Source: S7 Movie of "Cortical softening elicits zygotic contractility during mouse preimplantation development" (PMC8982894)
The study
The authors film mouse embryos during the cleavage stages and ask how contractility of the actomyosin cortex at the cell surface starts and what regulates it.

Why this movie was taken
To compare two image analyses on the same recording. A live 4-cell stage mouse embryo is shown twice in transmitted light (phase contrast in the methods), with no drug treatment mentioned. Left: Particle Image Velocimetry (PIV) between consecutive images; a subset of vectors is drawn, magenta for upward and green for downward movement. Right: local curvature, from circles fitted to 10-µm strips of the segmented outline; line colour codes curvature (no colour scale in the frames). One image every 5 s; the printed clock runs from 0 to 595 s. Scale bar 20 µm.

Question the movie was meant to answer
What surface movements and shape changes does each method report over about 10 min, and how do the two readouts compare?

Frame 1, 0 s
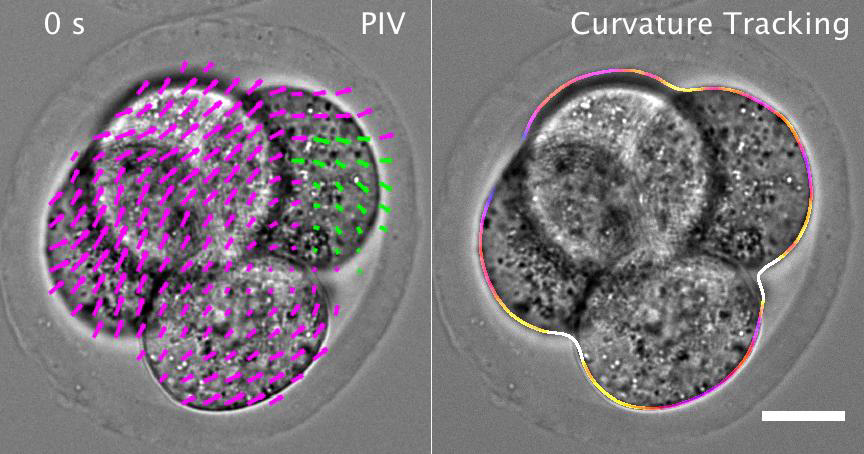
Four blastomeres of a mouse embryo sit inside the zona pellucida, the glycoprotein shell that holds them together. Each is bounded by an actomyosin cortex, a thin actin mesh beneath the membrane that myosin II pulls into tension. Cortical tension rounds the cells, while its balance with tension at cell-cell contacts sets how far neighbours spread on each other. In later, 8-cell embryos, the cortex is known to contract in waves that travel around the cell roughly every one to two minutes. This recording can test for such activity at the 4-cell stage: PIV follows displaced cytoplasmic granules and cell edges, whereas curvature tracking follows bending of the embryo's outline.

The embryo is not yet compacted: its blastomeres bulge as separate domes, with deep clefts where they meet, and none shows a cleavage furrow. One lies over its neighbours, so its edge partly overlaps theirs. Displacement vectors run nearly parallel across several cells, turning slightly downward only in part of one blastomere. Such coherence across cell boundaries suggests that the whole embryo is shifting or rotating slightly, rather than separate cortices contracting. The curvature differences mostly reflect resting shape, domes against clefts; a single time point cannot reveal waves.

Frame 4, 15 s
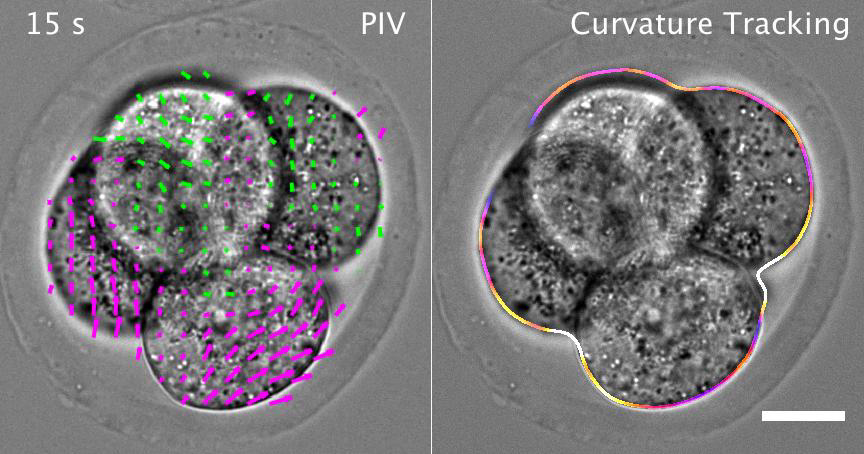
The blastomeres no longer move as one block: the common drift seen at the start gives way to motion that differs from cell to cell. Displacements run upward in the blastomere partly covered by the overlying cell, and obliquely upward in the one flanked by the two deep clefts, most strongly toward its free side. In the overlying cell and much of its other neighbour they have reversed to mostly weak downward motion.

Rigid rotation alone does not fit, because the cleft-flanked cell moves the wrong way for it. Cells may be shifting slightly against one another, or cortical tension may be displacing cytoplasm within them. The vector field has changed only once, so neither a wave nor a period can be claimed. The outline keeps its domes and clefts, with only small, patchy curvature changes: any cortical pulling so far deforms the surface very little.

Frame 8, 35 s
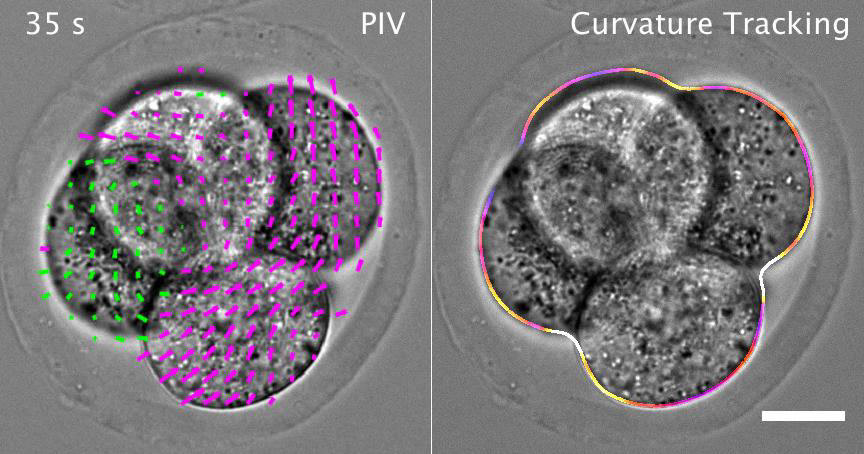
The four blastomeres now move mainly as one body, with the embryo probably turning slightly inside its zona. Displacement runs down in the partly covered cell, across and up in the cleft-flanked cell, up in the other neighbour and, weakly, outward over the upper part of the overlying cell. It is smallest near the overlying cell's middle, as around a pivot.

The partly covered cell reversed from upward to downward motion, fast at first and then weak, while the opposite neighbour sped up; a small drift added to the turn would explain this imbalance. The cells' independent-looking motion in the last note may therefore owe less to cortical pulling than suggested, although rotation still does not explain that moment. Each vector field is held for two images, so the turn rests on two readings.

The outline keeps its domes and clefts, with no travelling curvature change. A turning embryo need not bend its surface, so PIV registers motion that curvature largely ignores.

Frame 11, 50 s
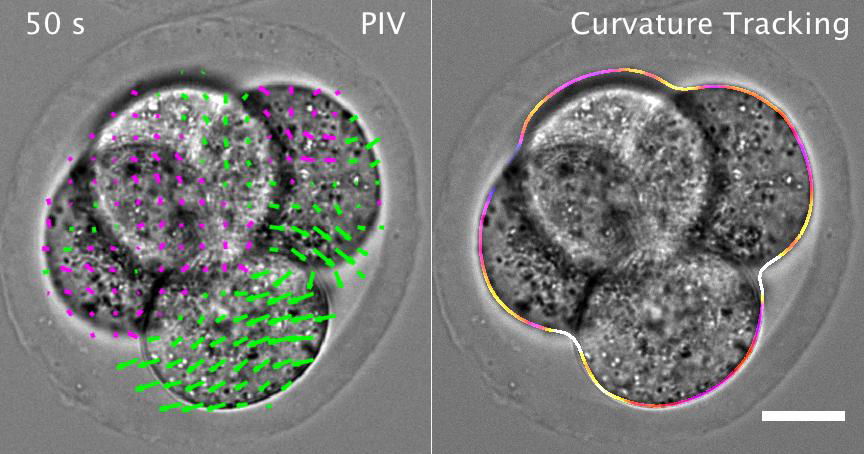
The embryo's brief turn has broken up into motion that differs between and within blastomeres. First the partly covered cell reversed again and moved outward with the overlying cell, while the opposite neighbour kept rising. In the cleft-flanked cell only the part near its contacts followed; its free half nearly stopped. Now that whole cell moves back, away from the cleft it shares with that neighbour, and the other two cells are almost still.

In the neighbour, material beside the cleft moves down and outward while the free edge higher up moves slightly inward. Rigid rotation or drift cannot produce such opposed motion in one cell, so cytoplasm is probably being displaced, perhaps by uneven cortical tension; movement out of focus could also contribute. The previous note's whole-embryo turn was therefore at most transient.

The domes and clefts hold their curvature, and repeated reversals do not yet amount to a period or a travelling wave.

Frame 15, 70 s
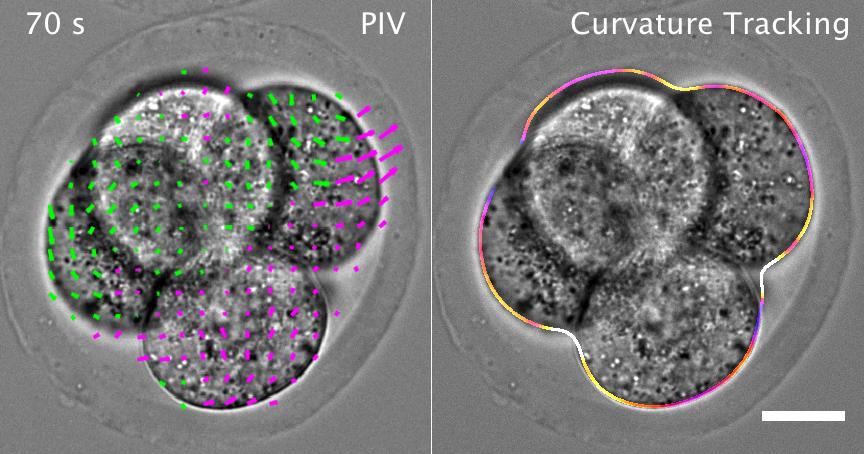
The blastomeres first join in a brief embryo-wide turn opposite in sense to the one at 35 s, then nearly stop, except in the cell across from the partly covered one. During the turn, the partly covered cell moves up and inward, this opposite neighbour runs down toward its cleft, and the cleft-flanked cell continues sideways and down, while the middle of the overlying cell stays nearly still. The motion at 50 s may have been the turn's uneven start rather than purely internal displacement. Still, the opposite neighbour moves fastest beside its contact with the overlying cell and slowest at its free edge, so some shear accompanies the turn.

By 70 s that neighbour moves outward, most strongly at its free side, while the others only drift. Such stretching suggests slight local bulging, perhaps as cortical tension relaxes there or rises elsewhere. Its outline shows no sustained curvature change, only flicker, so a contraction wave remains unproven.

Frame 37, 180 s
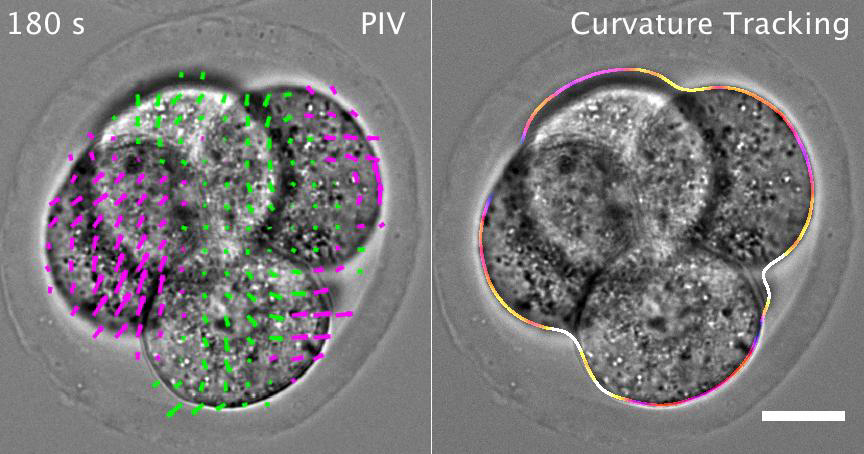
Beneath the embryo's short episodes of motion, one blastomere already keeps time. The cleft-flanked cell swings inward toward its opposite neighbour and back about every 65 s, reaching the inward end near 110 and 175 s as it had near 45 s; the others move less regularly. Around 130 s three cells surge sideways together while the cleft-flanked cell sinks. By 155 s the partly covered cell rises and its opposite neighbour descends, as in the turn before 70 s, but the cleft-flanked cell moves up, so this is not a simple turn. By 180 s the partly covered cell moves up and inward, while the cleft-flanked cell's free side moves outward near its cleft with the opposite neighbour.

That outline shows a small convex shoulder below a sharper cleft. Farther round the same cell, nearer the partly covered one, a convex stretch tightens with each inward swing, near 110 and 170 s, and eases around 140 s, its fitted radius changing between about 12 and 14 µm. Both readouts thus register one repeated local deformation. Rhythmic cortical tension could cause it, though tilting or a shift in where the phase edge is traced could contribute. The bend stays in place, so it looks like a pulse rather than a travelling wave; elsewhere domes and clefts hold.

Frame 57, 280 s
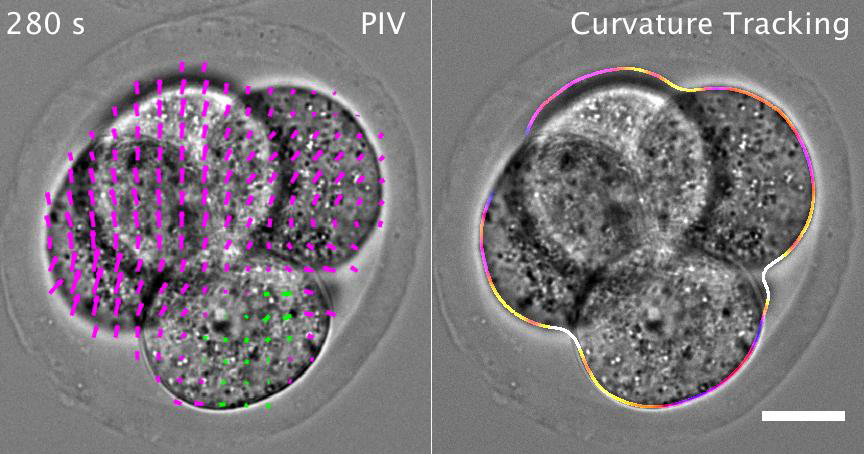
The embryo's motion is now dominated by a back-and-forth exchange between blastomeres, larger than before in the partly covered cell. The partly covered and overlying cells, moving up around 180-210 s, swing down from about 230 s, with the partly covered cell's free side pushed outward, while the cleft-flanked cell rises against them. Descent then spreads to the opposite neighbour, which is still sinking at 255 s as the overlying cell slows. By 270-280 s the first pair moves up together, the partly covered cell by about 1 µm between 260 and 295 s, while the cleft-flanked cell sinks more weakly. This staggered, opposed motion suggests cells sliding at their contacts and rounding slightly, probably from uneven cortical tension. The cleft-flanked cell's inward ends at about 175 and 250 s are about 75 s apart, within the range known for cortical waves.

The convex shoulder on the cleft-flanked cell persists in place and is probably standing shape. The tight stretch farther round behaves differently: it eases by about 215-220 s, tightens again near 250 s as the cell reaches its inward end, and has faded once more by 280 s. Its fading is therefore part of the cycle, which supports a recurring local deformation over a lasting feature. A compact structure, possibly nuclear, has sharpened inside this cell, so some motion probably runs out of focus.

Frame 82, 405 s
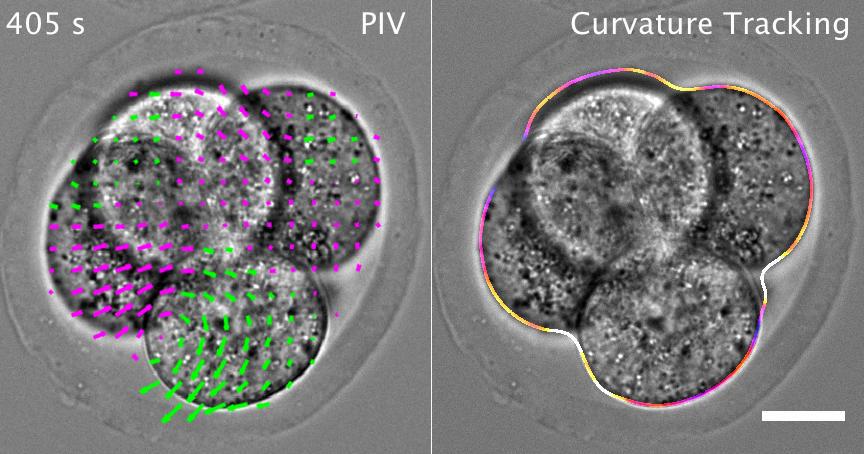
The cleft-flanked and partly covered blastomeres now trade movement in alternation. By 335-350 s the cleft-flanked cell pushes outward as the other moves up and inward; near 360 s both reverse together; by 405 s the outward push has returned. The cleft-flanked cell's inward ends, near 320 and 390 s, lie about 70 s apart, matching earlier spacings. This strengthens the case for a recurring process, probably rhythmic cortical tension, although contact between the cells could let one simply push the other.

The curvature readout keeps the same time. The convex bend on the cleft-flanked cell, on the side toward the partly covered cell, is tight near 320 s, opens by 355 s, tightens again from about 375 s and is tightest near 390 s, always when the cell is at the inward end of its swing. Its fitted radius runs between about 11.5 and 15 µm. A stretch of the partly covered cell's free edge bends in the opposite phase, tightest near 360 s. At 405 s the cleft-flanked cell's cytoplasm curves from its contacts toward the bend, a pattern unlike rigid drift, and the bend is still tight but about to ease. Tight convex bends share the clefts' colour, so the colour shows bend tightness rather than its direction. Each bend pulses in place, so no travelling wave is shown. The compact structure has blurred again, consistent with some out-of-focus motion or rolling.

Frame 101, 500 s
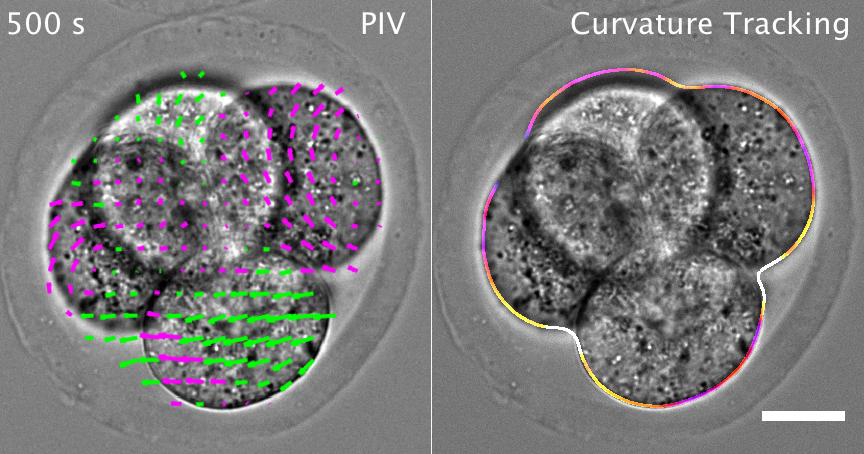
The blastomeres complete another exchange, this one lasting about 75 s. The partly covered cell sinks from about 430 to 455 s, then rises by 475-480 s; the cleft-flanked cell does roughly the reverse, moving back up toward the opposite neighbour and pushing outward again from 480 s. Spacings of about 70-75 s now recur several times, favouring rhythmic cortical tension, with cell-cell contacts probably coupling the partners. The sequence alone still cannot show which cell drives it.

At 475 s the cleft-flanked cell sinks on one side while its side by the opposite neighbour still moves outward, so its reversal is not simultaneous. That suggests uneven internal flow, though rolling remains possible. By 500 s it shifts almost sideways toward the partly covered cell, while the opposite neighbour rises.

The bend on the cleft-flanked cell has gone through the same cycle: it opened by about 435 s, was tight again from about 450 to 480 s while the cell was displaced inward, and has eased by 500 s. It does so at one place without travelling. PIV and curvature therefore follow the same rhythm, PIV as displacement throughout the cells and curvature as pulsing at a few sites on the outline. The embryo remains uncompacted.

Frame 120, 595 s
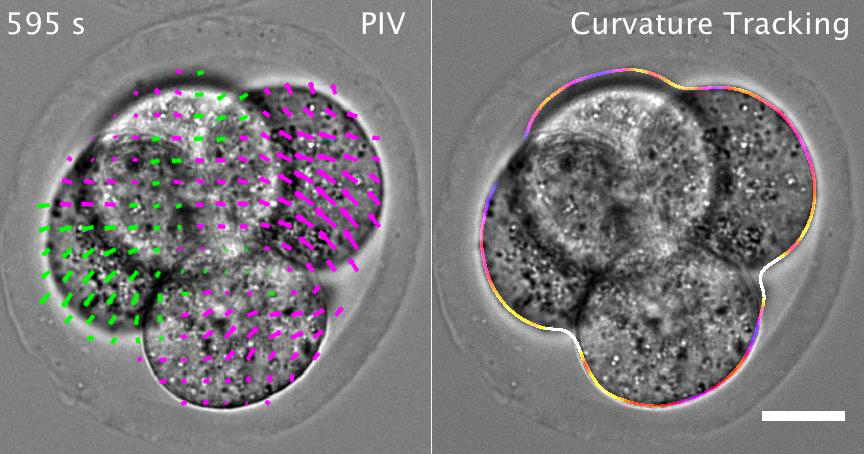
The embryo ends the recording with another exchange between blastomeres, mixed with some rocking of the whole group. At 525-535 s the cleft-flanked cell moves inward and up toward the opposite neighbour while the partly covered cell sinks. By 550-570 s both have reversed, and at 595 s the first arrangement returns, about 65-70 s later. Here the partly covered cell turns first: its lower part is already sinking at 580-585 s while its partner still moves back.

At 595 s the opposite neighbour also swings up and inward around a quieter centre, as in the turn at 35 s. Rocking does not account for everything: the opposite neighbour barely joins at 525 s and moves outward at 550 s. The zona does not swing with this rhythm, so the cells move inside it.

Curvature repeats the cycle once more. The bend on the cleft-flanked cell tightens to a maximum near 540 s, when that cell is at the inward end of its swing, and has opened again by 575-580 s, as a stretch of the partly covered cell's free edge bends most tightly. The bends pulse in place while domes and clefts persist. PIV and curvature thus both report a recurring deformation of about 70 s, which rhythmic cortical tension probably drives, but neither shows a bend travelling around a cell and myosin is not seen.

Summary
Four uncompacted mouse blastomeres share the zona pellucida. Cortical actomyosin tension rounds each cell, while the balance with contact tension leaves deep clefts between them. Over 595 s, no cell divides or compacts, and the contact between the partly covered and cleft-flanked cells barely shifts in the kymograph.

Motion nevertheless keeps reversing, with a rhythm of about 70 s. The cleft-flanked cell shows it throughout, reaching the inward end of its swing near 45, 110, 175, 250, 320, 390, 470 and 545 s. The partly covered cell joins strongly from about 200 s, swinging in opposite phase, and its movements then reach up to about 1 µm. Shared drift, brief turns (35 and 65 s) and rocking are mixed in, but shifting or turning the embryo as one body accounts for only about a third of the short-term motion, and the zona does not share the rhythm.

In 8-cell embryos, pulsed actomyosin contraction helps contacts lengthen during compaction (PMC7043108). The period here, and the study's presentation of this same embryo as its 4-cell example of periodic cortical waves, make rhythmic cortical tension the likeliest driver. Neither myosin nor tension is measured in this movie, and no bend is seen travelling around a cell.

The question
The two readouts agree on the rhythm. PIV reports it as alternating displacement across cell interiors, but mixes cortical deformation with cytoplasmic movement, rocking and probably out-of-focus motion. Curvature reports stable domes and clefts plus sites that pulse. The clearest is a convex bend on the cleft-flanked cell, toward the partly covered cell: it tightens near 45, 110, 170, 250, 320, 390, 465 and 540 s, each time with that cell's inward swing, the fitted radius falling from about 14-15 to 11-12.5 µm once the pulses become strong (from 110 s). A stretch of the partly covered cell's free edge pulses in opposite phase, most clearly after 340 s.

Curvature samples only the outer outline and shows the rhythm at few places, whereas PIV shows it in most cells. The edge's phase contrast also changes at the main bend, so the size of that bend partly depends on where the outline is drawn. Without a curvature scale or more embryos, their sensitivities cannot be ranked.

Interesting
1. The partly covered and cleft-flanked cells oscillate in opposite phase without a steady leader. The partly covered cell turns up to about 12 s later near 260 and 330 s, almost together with its neighbour near 360 s, and about 5-10 s earlier after 460 s. Two oscillators coupled loosely through their contact, or rocking with a changing axis, could explain this. Confidence is moderate for the opposite phase, low for the cause. Filming separated blastomeres would test whether each keeps its own rhythm.

2. The main bend pulses eight times at one site instead of travelling. A weaker or stiffer patch of cortex beside the contact could fold whenever the cell is displaced; a wave crossing the imaged plane obliquely could also look stationary, as could cell tilt. Confidence is high for the recurrence in the traced outline, low for its cause. Myosin and membrane reporters imaged in 3D, with repeated segmentation, would separate these.

3. The embryo moves repeatedly with little lasting shape change: its outline ends mostly within about 0.6 µm of where it began. Weak contractions may be opposed by a stiff cortex, so that each deformation springs back. Confidence is high for the small net change, low for its cause. Micropipette tension measurements and myosin inhibition would help.

